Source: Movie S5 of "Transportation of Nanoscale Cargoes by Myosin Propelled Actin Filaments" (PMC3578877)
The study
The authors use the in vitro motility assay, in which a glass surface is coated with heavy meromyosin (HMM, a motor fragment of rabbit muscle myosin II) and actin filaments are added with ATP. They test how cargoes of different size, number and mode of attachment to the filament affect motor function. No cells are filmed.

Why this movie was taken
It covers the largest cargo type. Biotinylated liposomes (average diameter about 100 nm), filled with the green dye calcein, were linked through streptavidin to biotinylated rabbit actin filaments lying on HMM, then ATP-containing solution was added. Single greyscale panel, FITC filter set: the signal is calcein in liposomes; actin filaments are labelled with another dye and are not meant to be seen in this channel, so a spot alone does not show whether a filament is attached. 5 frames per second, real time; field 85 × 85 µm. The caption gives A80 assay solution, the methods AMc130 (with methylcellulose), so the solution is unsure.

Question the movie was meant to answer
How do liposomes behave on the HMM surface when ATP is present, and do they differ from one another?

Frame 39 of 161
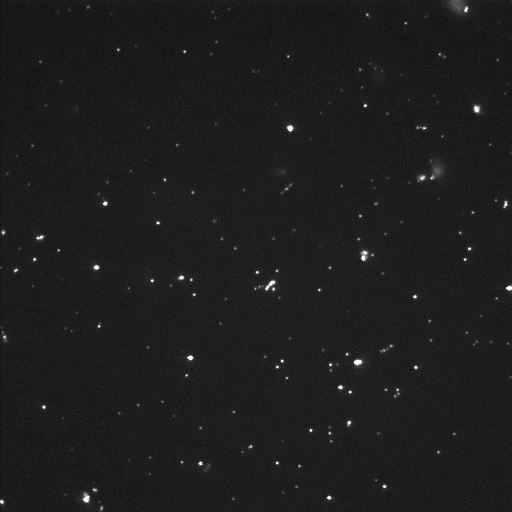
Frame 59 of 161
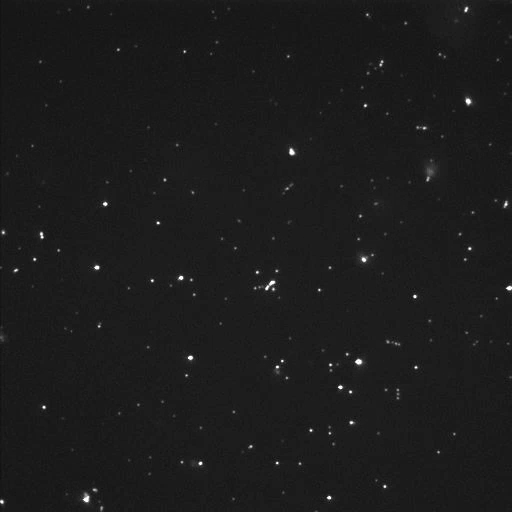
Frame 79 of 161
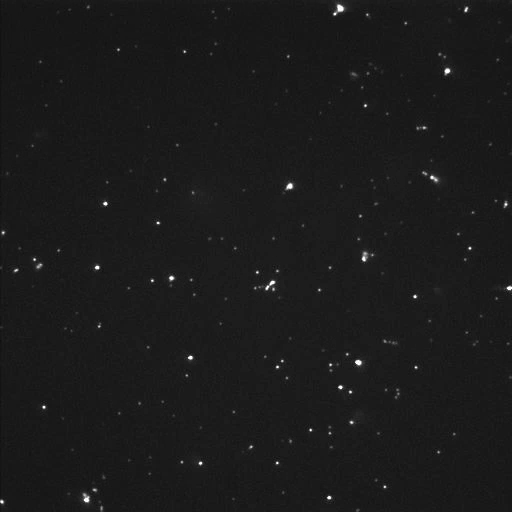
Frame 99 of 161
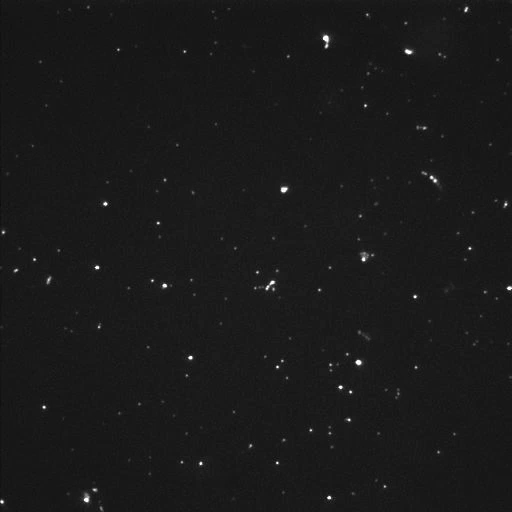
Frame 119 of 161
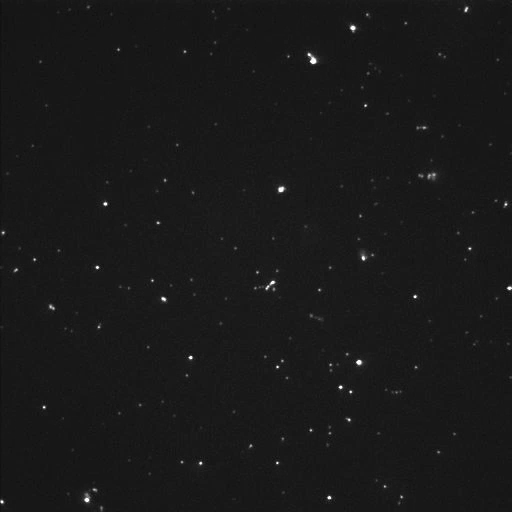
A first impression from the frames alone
Two neighbouring immobile liposomes start about equally bright, but one loses most of its calcein while the other stays bright. Seen: both spots are sharp and similarly bright in frames 1-39. The lower one weakens from about frames 42-51 and is faint by frame 79, while the upper one stays bright to frame 161. Neighbours this close share illumination and focus, so uniform bleaching should not separate them. Inference: the lower liposome may leak or partly rupture, or one spot may hold several liposomes. The notes treat fading as one common bleaching of about 40%. If cargo integrity varies, brightness is unreliable as a size measure from early on. The background does not mention calcein loss.

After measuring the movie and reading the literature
Some dye-filled liposomes fade far faster than neighbours
Two stuck dye-filled liposomes 2 µm apart do fade at very different rates, as do others (18 of 89 fade fast), but fading starts with the recording and the authors already mention bleaching of small liposomes, so uneven bleaching is more likely than leakage, though no test in this movie can exclude a leak.

What is missing comes first: the movie has no membrane dye, dark interval, changed light dose or no-ATP control, so dye loss and dye bleaching cannot be separated directly.

What is seen: two stuck liposomes about 2 µm apart fade differently. The upper keeps 46% of its signal at frame 161, the lower 9%. This survives masking of saturated pixels and two assumed gammas; the lower spot neither moves nor widens. One common bleaching rate is excluded.

The first reader's timing is wrong. The lower spot is about 1.5 times brighter at frame 1, fades from the start and crosses the upper near frames 21-24. Display saturation until about frame 40 made the pair look equal.

The pair is not special. Of 89 usable stationary spots, 18 keep less than 40% by about frame 84, while the median keeps 67%. Saturation affects 38 of the 89, but 7 of 51 unsaturated spots are also fast. Fast spots are scattered, so the cause lies in the particle rather than its place.

Cause (inferred): rapid loss is concentrated early. In windows starting at frames 1, 21 and 41, 4/78, 7/78 and 5/75 clean spots lose over 40% in 25 frames; later windows give none, except one late spot. Liposomes emptying spontaneously this fast should have emptied during washing. The light at the start of recording is the simplest trigger, though ATP infusion is another and earlier illumination is unrecorded. Full calcein liposomes are strongly self-quenched (about 100 mM inside; 99% quenched at 50 mM), so leakage should first brighten them. None of the 7 unsaturated fast spots brightens; 11 others, the lower spot included, are clipped and hardly test this. Six clean slow spots do brighten slightly and 33 of 49 slow spots steepen, but 16 do not, and a shared-rate quenching model did not beat free exponentials. I put uneven bleaching at about 65%. Light-induced leakage (about 20%) keeps one suggestive case: a spot collapsing in place over frames 15-22 without a halo.

Movie S6 cannot decide: 5 stationary spots over about 6 s, none fast.

The source caption already says single 'small' liposomes are photobleached; no liposome figure plots intensity. What remains is a measured spread and the finding that brighter spots fade fast at least as often (14/47 against 4/42, p=0.02). The practical caution that brightness is a poor late measure of liposome size holds for this movie; leak or rupture is not shown.

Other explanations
(1) Light-induced permeabilisation of some liposomes, about 20%. For: same start-locked timing; (233,498), 1 spot of 89, drops from about 2070 to about 670 over f15-22 in place, no halo. Against: 0/7 testable fast spots dequench; but already dilute calcein leaking slowly would not brighten either. Calcein liposomes without DC8,9PC did not release dye under light (other lipids, bulk).
(2) Spontaneous or HMM/ATP-driven leak, about 10%. Against: early concentration of fading. For: ATP infusion just before recording could also synchronise it; not testable.
(3) Several liposomes per spot: could give the 5% residue in the lower spot and the late loss in (279,297); not the smooth 7.8 s decay by itself.
(4) Focus, drift, uneven illumination, clipping or display gamma as the whole cause, under 5%. Clipping does explain the apparent late onset.

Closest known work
PMC3578877 (source, opened): nearest; says small liposomes bleach in this very movie. Left over: the measured spread (18/89 fast) and the brightness relation.
PMC7895399 (opened): calcein self-quenching, 99% at 50 mM; free solution, no bleaching kinetics.
PMC7462490 (opened): calcein liposomes leak under LED light only with photosensitive DC8,9PC; bulk, other lipid.
PMC12184303 (opened): says TIRF single-vesicle permeabilisation assays are susceptible to photobleaching; does not measure a spread.
PMC9986866 (opened): self-quenching of a membrane dye; different system.
PMC11021190 (abstract only): liposome preparations are heterogeneous.
No paper measuring the spread of bleaching rates among single calcein liposomes was found by title/abstract search, which is weak evidence of absence.

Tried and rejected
Defocus or detachment. Uneven illumination. Clipping or gamma as sole cause. Sudden rupture of the lower spot (largest single-frame drop 4.7%). Shared-rate self-quenching model: no better than exponentials. My earlier '10 of 89 first brighten' used binned fits on partly clipped spots; the stricter sustained test leaves 6 clean spots. My earlier 'none of 18 brightens' is narrowed to 0 of 7 unsaturated. Mean rms values in a check are spoilt by failed fits and unused. Most hits of the collapse scan look like moving spots crossing the aperture (inference; only (233,498) was inspected).

